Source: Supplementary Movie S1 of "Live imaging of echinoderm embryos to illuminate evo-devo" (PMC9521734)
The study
A methods paper. The authors describe how to label, mount and film live early embryos of sea urchins and sea stars for many hours, so that cell shape, cell contacts and cell divisions can be followed and compared between species.

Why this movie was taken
To try similar protocols on an animal that is not an echinoderm, the snail Crepidula atrasolea. One embryo is seen from the animal side, starting at the 4-cell stage. Uncleaved embryos were injected to express two fluorescent markers: lck-mCitrine (yellow), which labels cell membranes, and H2B-CFP (blue/cyan), a tagged histone that labels nuclei and chromosomes. No experimental perturbation is mentioned. Single panel. The printed clock runs from 0:00:00 to 15:15:00 (h:min:s) over 62 frames, so about 15 min per frame if evenly spaced. Scale bar 50 µm. The microscope, and whether frames are single planes or projections, are not stated in the main text.

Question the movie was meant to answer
Can the cells of this embryo be followed over many hours with these markers, and when, where and how do they divide and change shape and arrangement?

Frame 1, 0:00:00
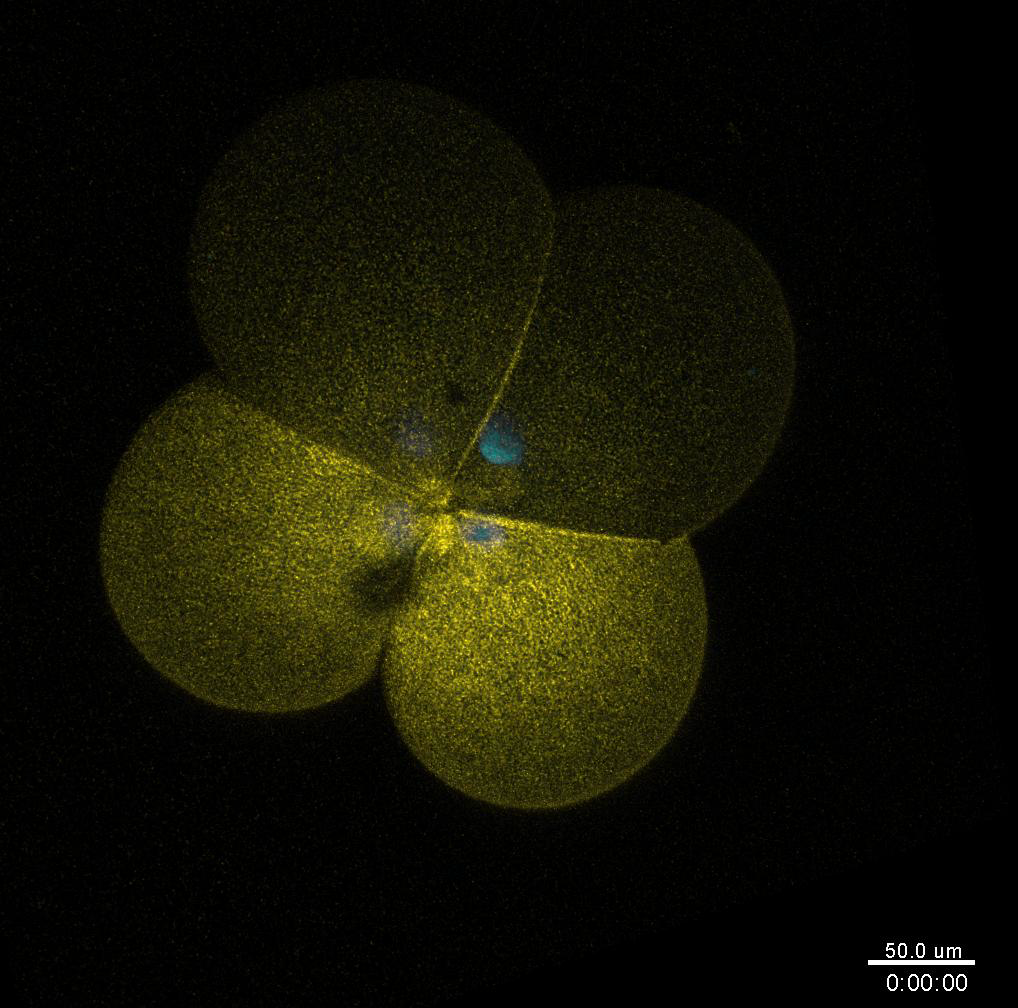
The four founder blastomeres (A to D) of a snail embryo meet at the animal pole, each a yolk-rich cell roughly 150 µm or more across. In *Crepidula* and other spiralians, the nucleus and clear cytoplasm sit animally while yolk fills the vegetal part. The spindles of third cleavage are therefore asymmetric and tilted, and each macromere buds off a small micromere. Repeated rounds with alternating tilt build quartets of micromeres, which form the ectoderm and, in certain lineages, mesoderm. Lck-mCitrine should reveal cell borders and H2B-CFP the chromosomes, so the movie can test whether this sequence can be followed cell by cell.

The embryo has not yet begun visible third cleavage: there are no micromeres, and four nuclear signals cluster around the central junction, as expected from animal-biased nuclei. The H2B signals are single, fairly rounded patches, which suggests interphase, although the compact core in one cell could be early condensation. The cells bulge freely outward but flatten where they adhere, and lck marks several of these contacts. Two neighbouring cells carry much more lck signal, much of it spread across the cell; they probably inherited or translated more of the injected marker, perhaps as daughters of one 2-cell blastomere.

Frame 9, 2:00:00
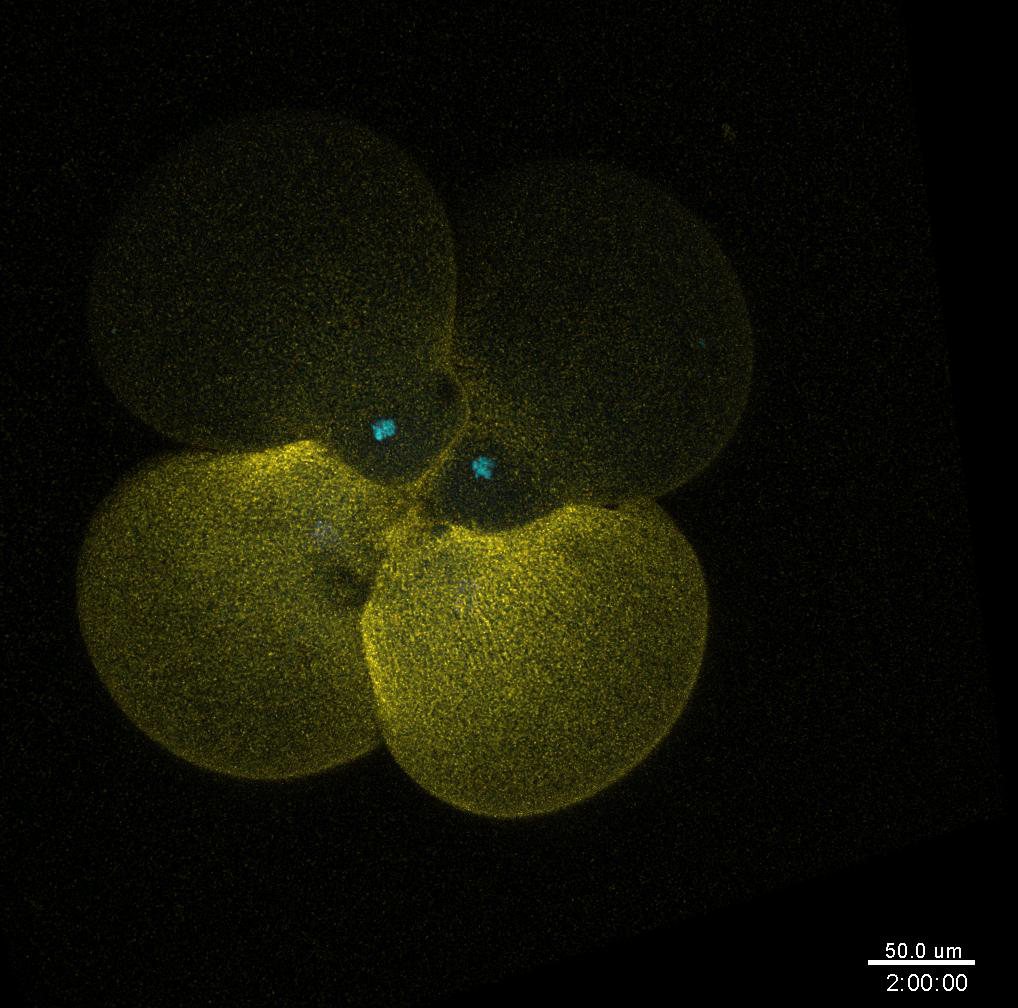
The two weakly lck-labelled blastomeres have begun third cleavage, each pushing out a small animal lobe, the forming first-quartet micromere, with a compact H2B mass. All four nuclei first swelled as the blastomeres flattened together, which is typical of interphase; the compact core noted earlier was therefore not lasting condensation. By 1:15 this pair had condensed chromosomes, and by 1:45 one chromosome set formed a bar, probably a metaphase plate seen edge-on. The cells then rounded and their contacts shortened, probably from mitotic cortical tension.

The strongly labelled pair kept large nuclei at 1:15, and their H2B patches shrank only later, so they lag by perhaps 15–30 min. The shared timing and label level within each pair fit sister origin.

The lobes look clear, probably because they are yolk-poor. One leans clockwise over its neighbour, as expected for dextral cleavage. Sister chromatids for the macromeres are probably deeper, and complete separation is not yet visible.

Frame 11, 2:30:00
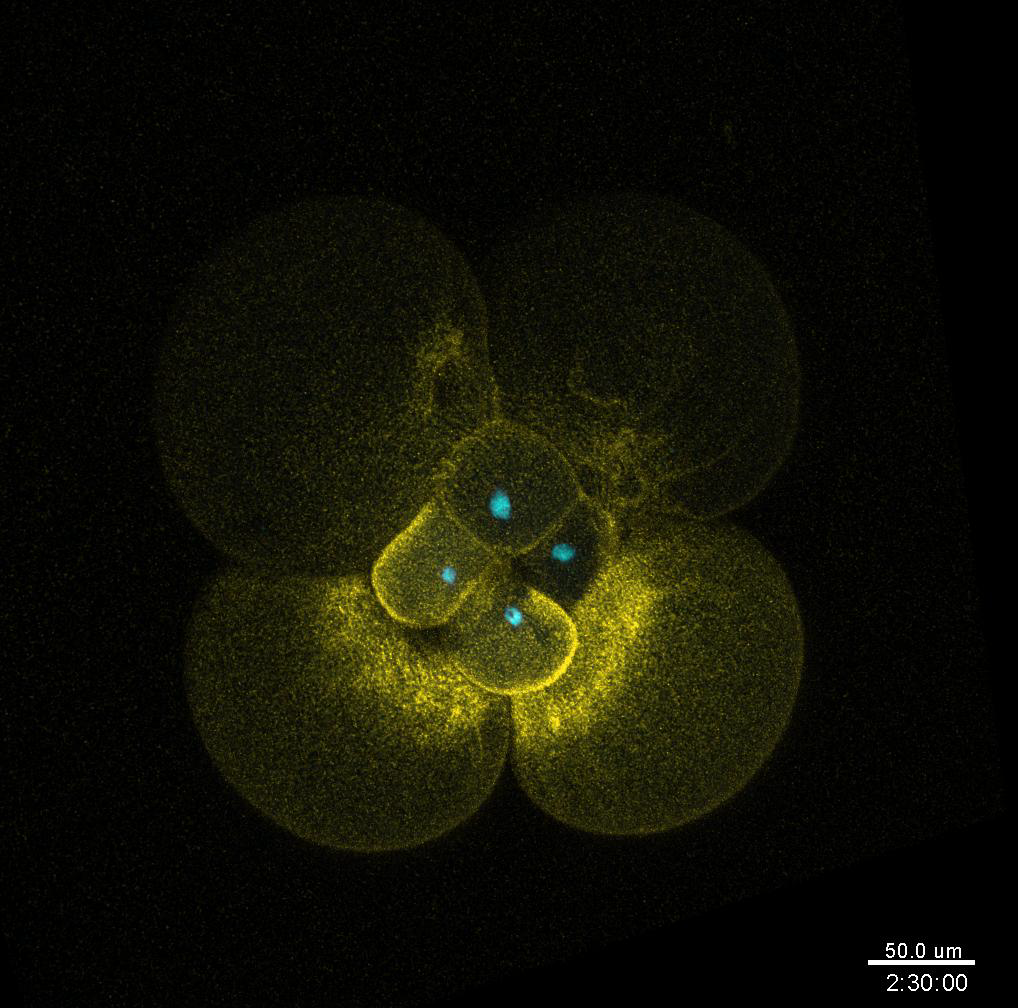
All four blastomeres have now budded off a first-quartet micromere (1a–1d), giving the 8-cell stage. The weakly labelled pair led: by 2:15 their micromeres were outlined by lck, while one strongly labelled cell was still only bulging. By 2:30 that last micromere was also largely outlined, so the lag was about 15 min, though final abscission cannot be judged. Each micromere is displaced clockwise from its parent macromere and sits over the furrow between two macromeres, confirming the dextral tilt in all four lineages.

H2B masses in the earlier pair have enlarged since 2:15, suggesting decondensation and nuclear re-formation. The last cell's H2B forms a small ring, probably telophase chromosomes viewed along the spindle axis. The macromeres' own sister nuclei remain unseen, probably hidden beneath yolk.

Macromeres now carry patchy lck around the micromere bases, strongest in the brightly labelled pair. This may be membrane added or gathered during furrowing, or membrane-rich animal cytoplasm.

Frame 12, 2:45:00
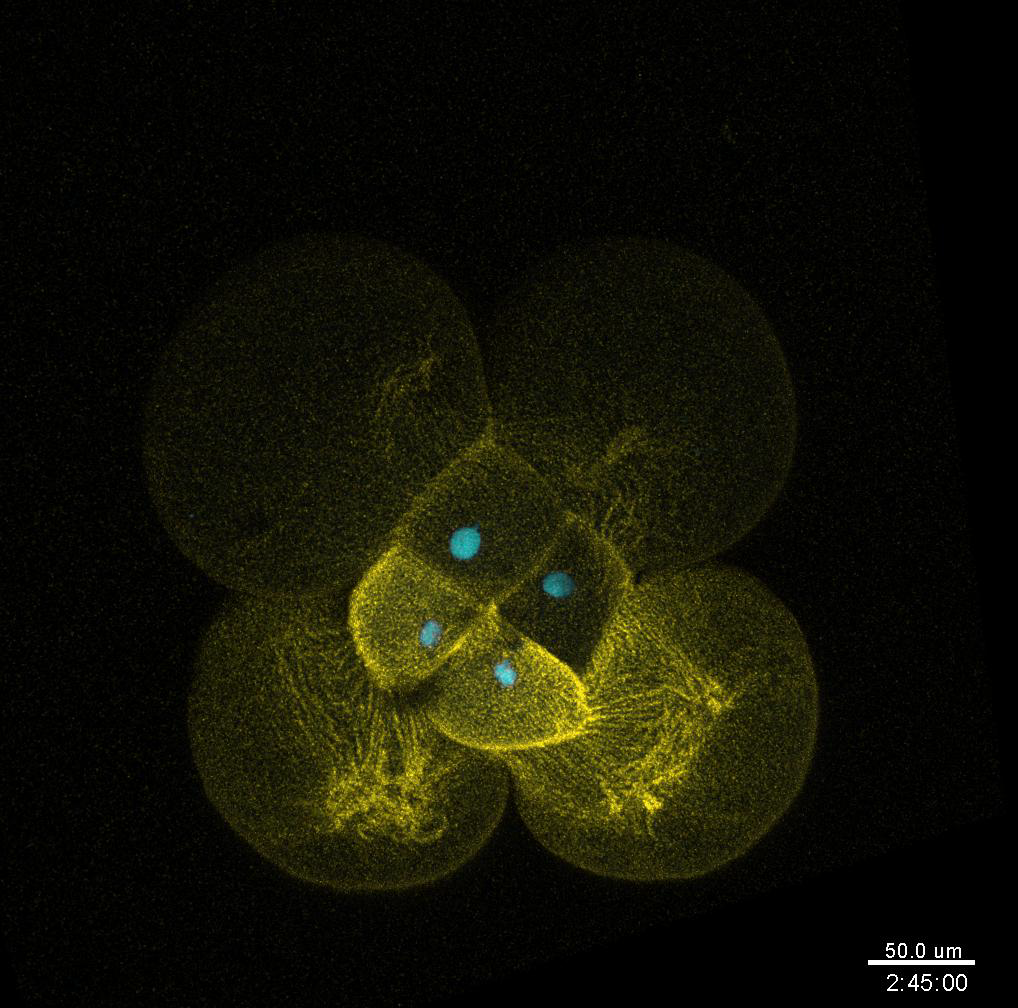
The four first-quartet micromeres are now adhering to one another, forming a compact animal cap as they leave mitosis. Their rounded sides have flattened into straight shared borders that nearly meet at a central point, though a notch remains between the two strongly labelled micromeres. Falling cortical tension and growing cell-cell adhesion probably drive this. H2B patches in the earlier pair are now larger and rounder, as expected for re-formed interphase nuclei. The later pair's nuclei are smaller, and the last ring has filled in, so the lag persists.

The macromeres changed most: the diffuse lck around the micromere bases has resolved into fine strands fanning outward to tangles roughly 50–60 µm away. The pattern is faint in the weakly labelled macromeres, so it is not limited to the bright pair. The strands may be surface folds pulled taut by the spreading micromeres, or membranes aligned along post-mitotic microtubule asters; lck alone cannot distinguish these.

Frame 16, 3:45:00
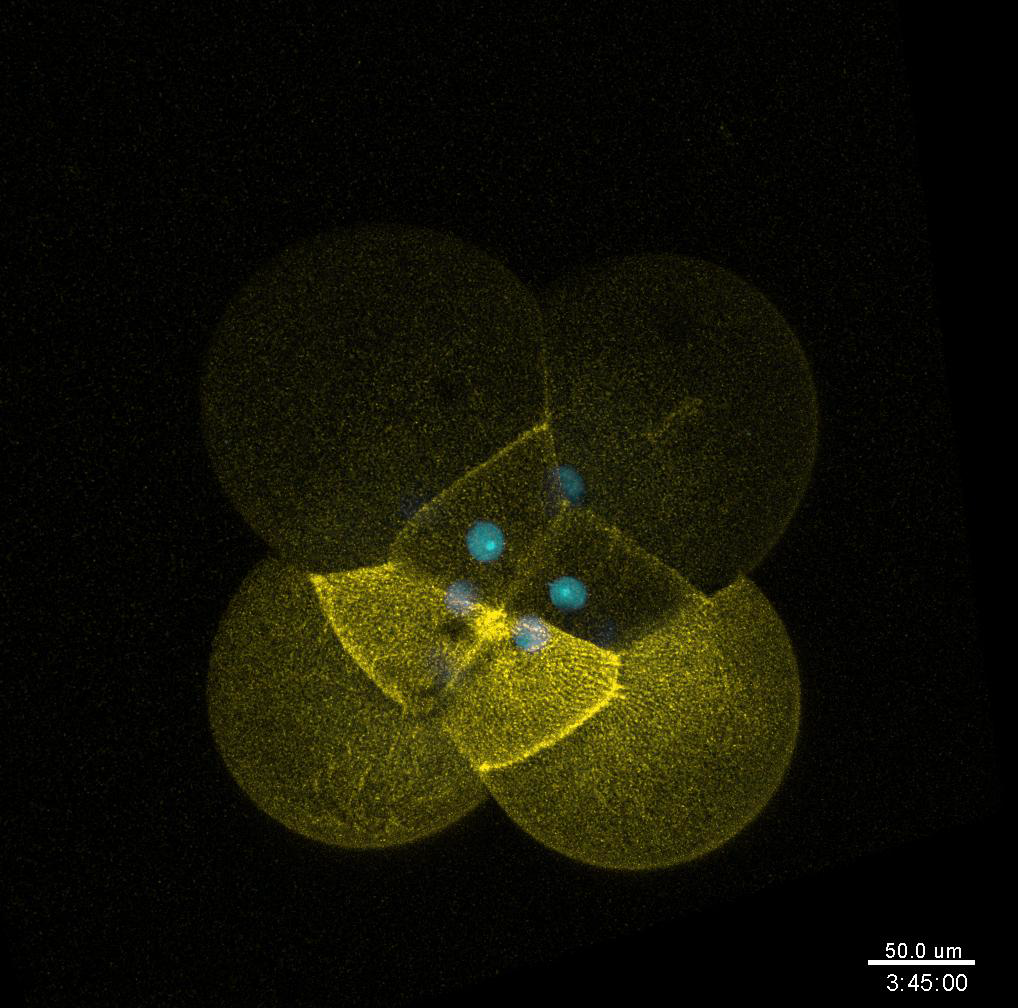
The 8-cell embryo is compacting in interphase. The four first-quartet micromeres spread outward, widening the animal cap from about 135 to 185 µm. Their rounded outer edges straighten and their corners wedge into the furrows between macromeres, while the macromeres press closer together. Adhesion and relaxed post-mitotic cortices probably drive this. The lck signal concentrates where the micromeres meet, consistent with crowded membrane.

Micromere nuclei enlarge and round up, and those of the strongly labelled pair shift toward the central junction. The weakly labelled pair show a brighter H2B focus, perhaps dense chromatin by a nucleolus. The missing macromere nuclei now appear around the cap, first in a weakly labelled macromere at 3:00, so they lie animally. That nucleus is almost lost by 3:45, probably to depth or the overlying micromere; early mitosis cannot be excluded.

The macromere strands mostly fade by 3:45 while the cap is still wider, which weakens the idea that spreading alone pulled them taut. Transient surface folds or aster-aligned membrane remain possible.

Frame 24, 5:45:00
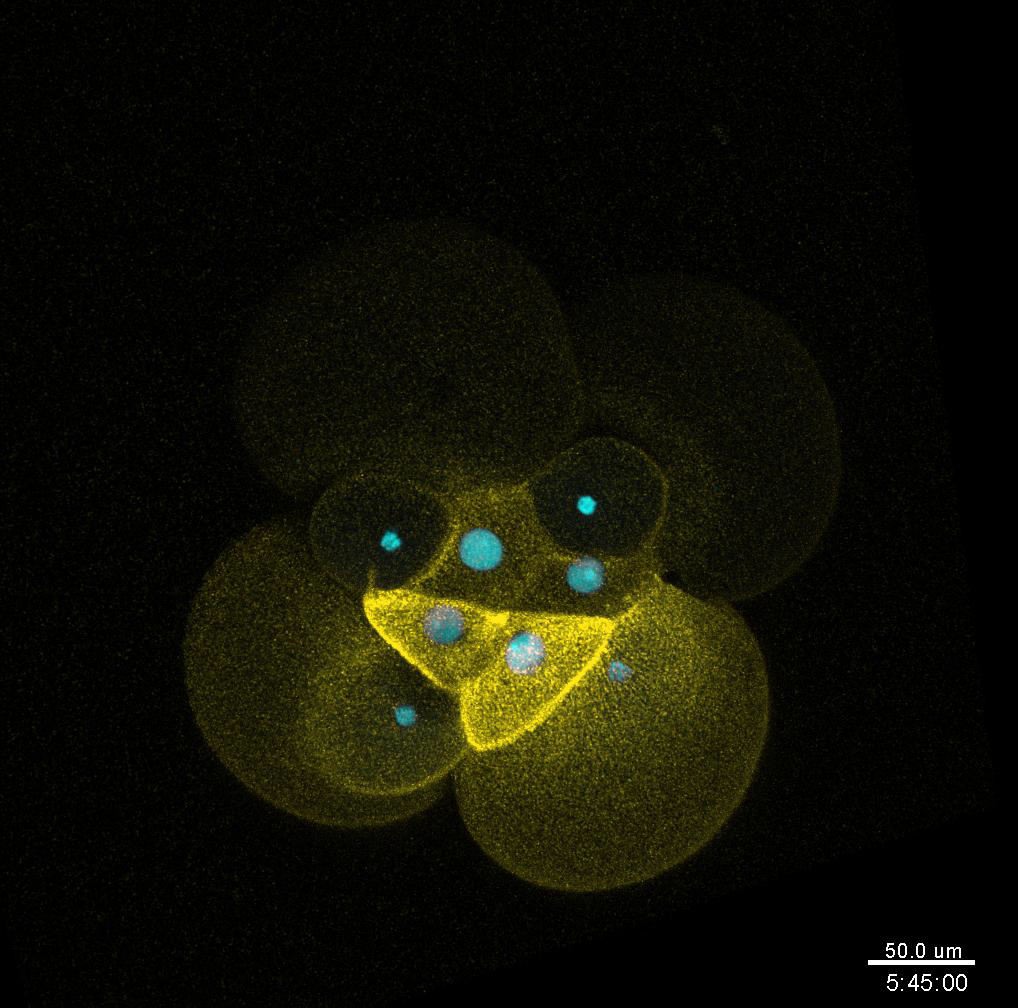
The macromeres are budding the second micromere quartet (2a–2d), carrying the embryo from 8 toward 12 cells. Their nuclei swelled to as much as 28 µm by 4:45, so the nucleus nearly lost at 3:45 was in interphase and simply obscured. By 5:00 one weakly labelled macromere had thread-like condensed chromosomes; all four H2B masses were shrinking by 5:30. Between 5:30 and 5:45 the macromeres rounded apart and the weakly labelled pair pushed out clear, lck-outlined lobes. One strongly labelled macromere is bulging and the other has no visible lobe, so the sister-pair lag persists.

These lobes lean counterclockwise, the expected reversal to sinistral cleavage. Macromere nuclei already lay on that side before condensation, so early nuclear and centrosome placement probably biases spindle tilt.

First-quartet nuclei stay round and enlarge, showing that these micromeres cycle later than the macromeres. Their cap is indented by the new lobes, probably because stiff mitotic cells press into softer interphase neighbours.

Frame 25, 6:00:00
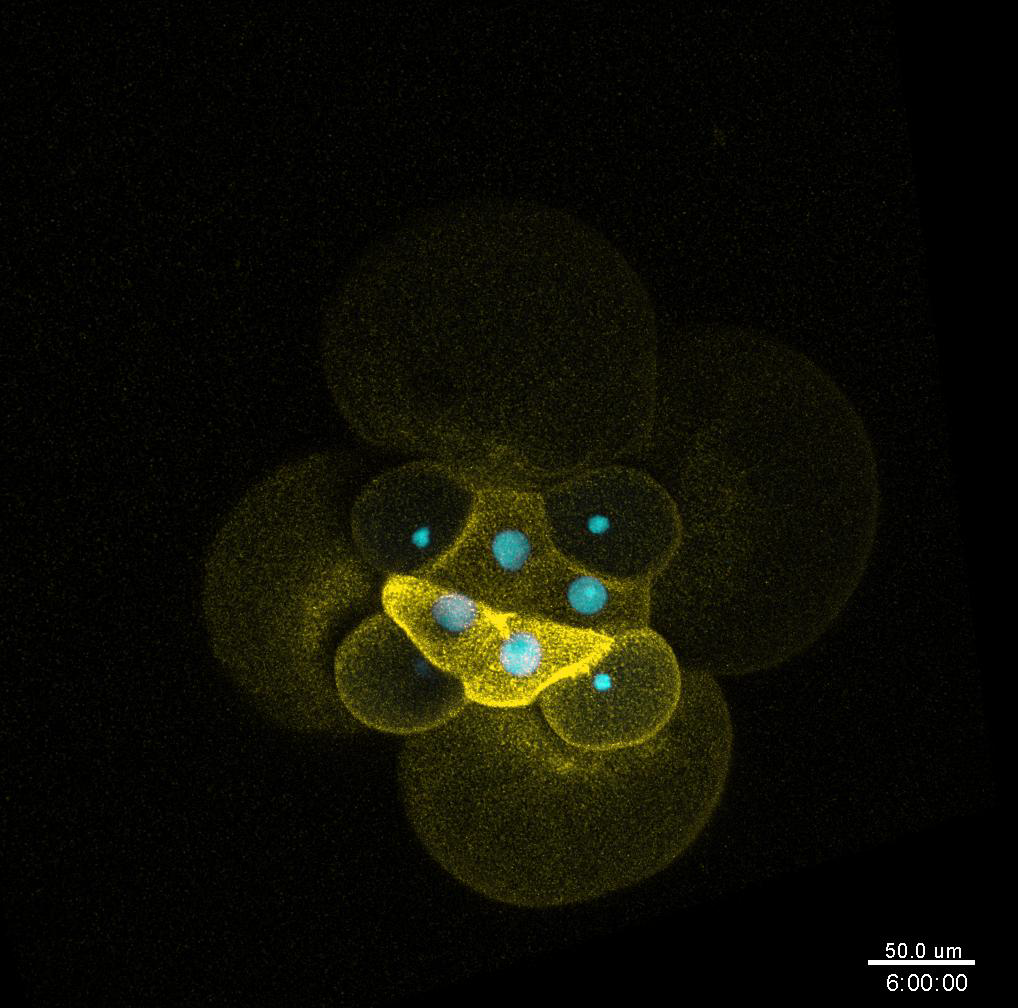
The embryo reaches the 12-cell arrangement as the second micromere quartet (2a–2d) rounds up. The last strongly labelled macromere, which had no distinct lobe at 5:45, now carries a clear, lck-outlined micromere, so the pair's lag is again about 15 min or less. Three micromeres still hold compact H2B masses, as expected just after anaphase. The fourth has only a faint patch beside the cap, probably deeper, and abscission remains unproven.

The whole embryo turned roughly 15° clockwise, which could be drift. The macromeres turned somewhat further than their new micromeres, adding to the micromeres' counterclockwise offset and supporting sinistral cleavage; chiral cortical actomyosin torque may contribute.

The first quartet keeps large interphase nuclei, while its cap is scalloped by all four rounded daughters, as expected for softer cells yielding to stiffer ones. Patchy lck has reappeared on the macromeres near the new micromere bases, as after third cleavage, so this membrane signal probably accompanies each unequal division.

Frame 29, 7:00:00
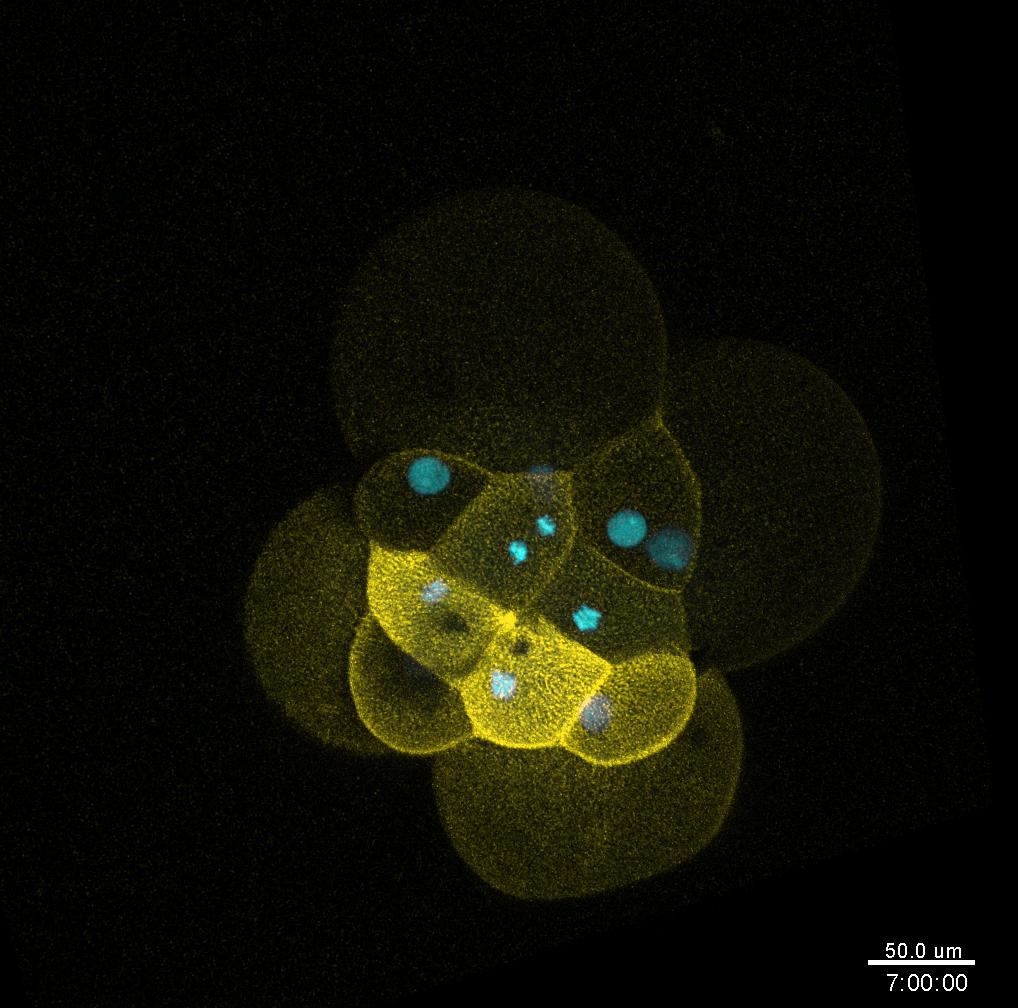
The first-quartet micromeres are now entering mitosis, following the macromeres by about an hour and starting the 12-to-16-cell step. One weakly labelled micromere's H2B turned granular at 6:15, formed a metaphase plate by 6:30 and has separated into two anaphase sets about 18 µm apart at 7:00; no furrow is visible yet. Its inner set lies counterclockwise of its outer set, fitting a sinistral tilt. Its weakly labelled neighbour kept a round nucleus until 6:45 and condensed only by 7:00, so timing no longer matches within this pair. The strongly labelled pair's H2B has shrunk into grainy patches, probably prophase or prometaphase; dark lck-poor spots beside them may be membrane-excluding spindle poles.

The second quartet is returning to interphase: visible nuclei swell, and the cells flatten against the cap and wedge into macromere furrows. Fainter nuclei beside them probably belong to deeper macromeres. Macromere lck tangles returned at 6:15–6:30, then faded, strengthening their link to mitotic exit.

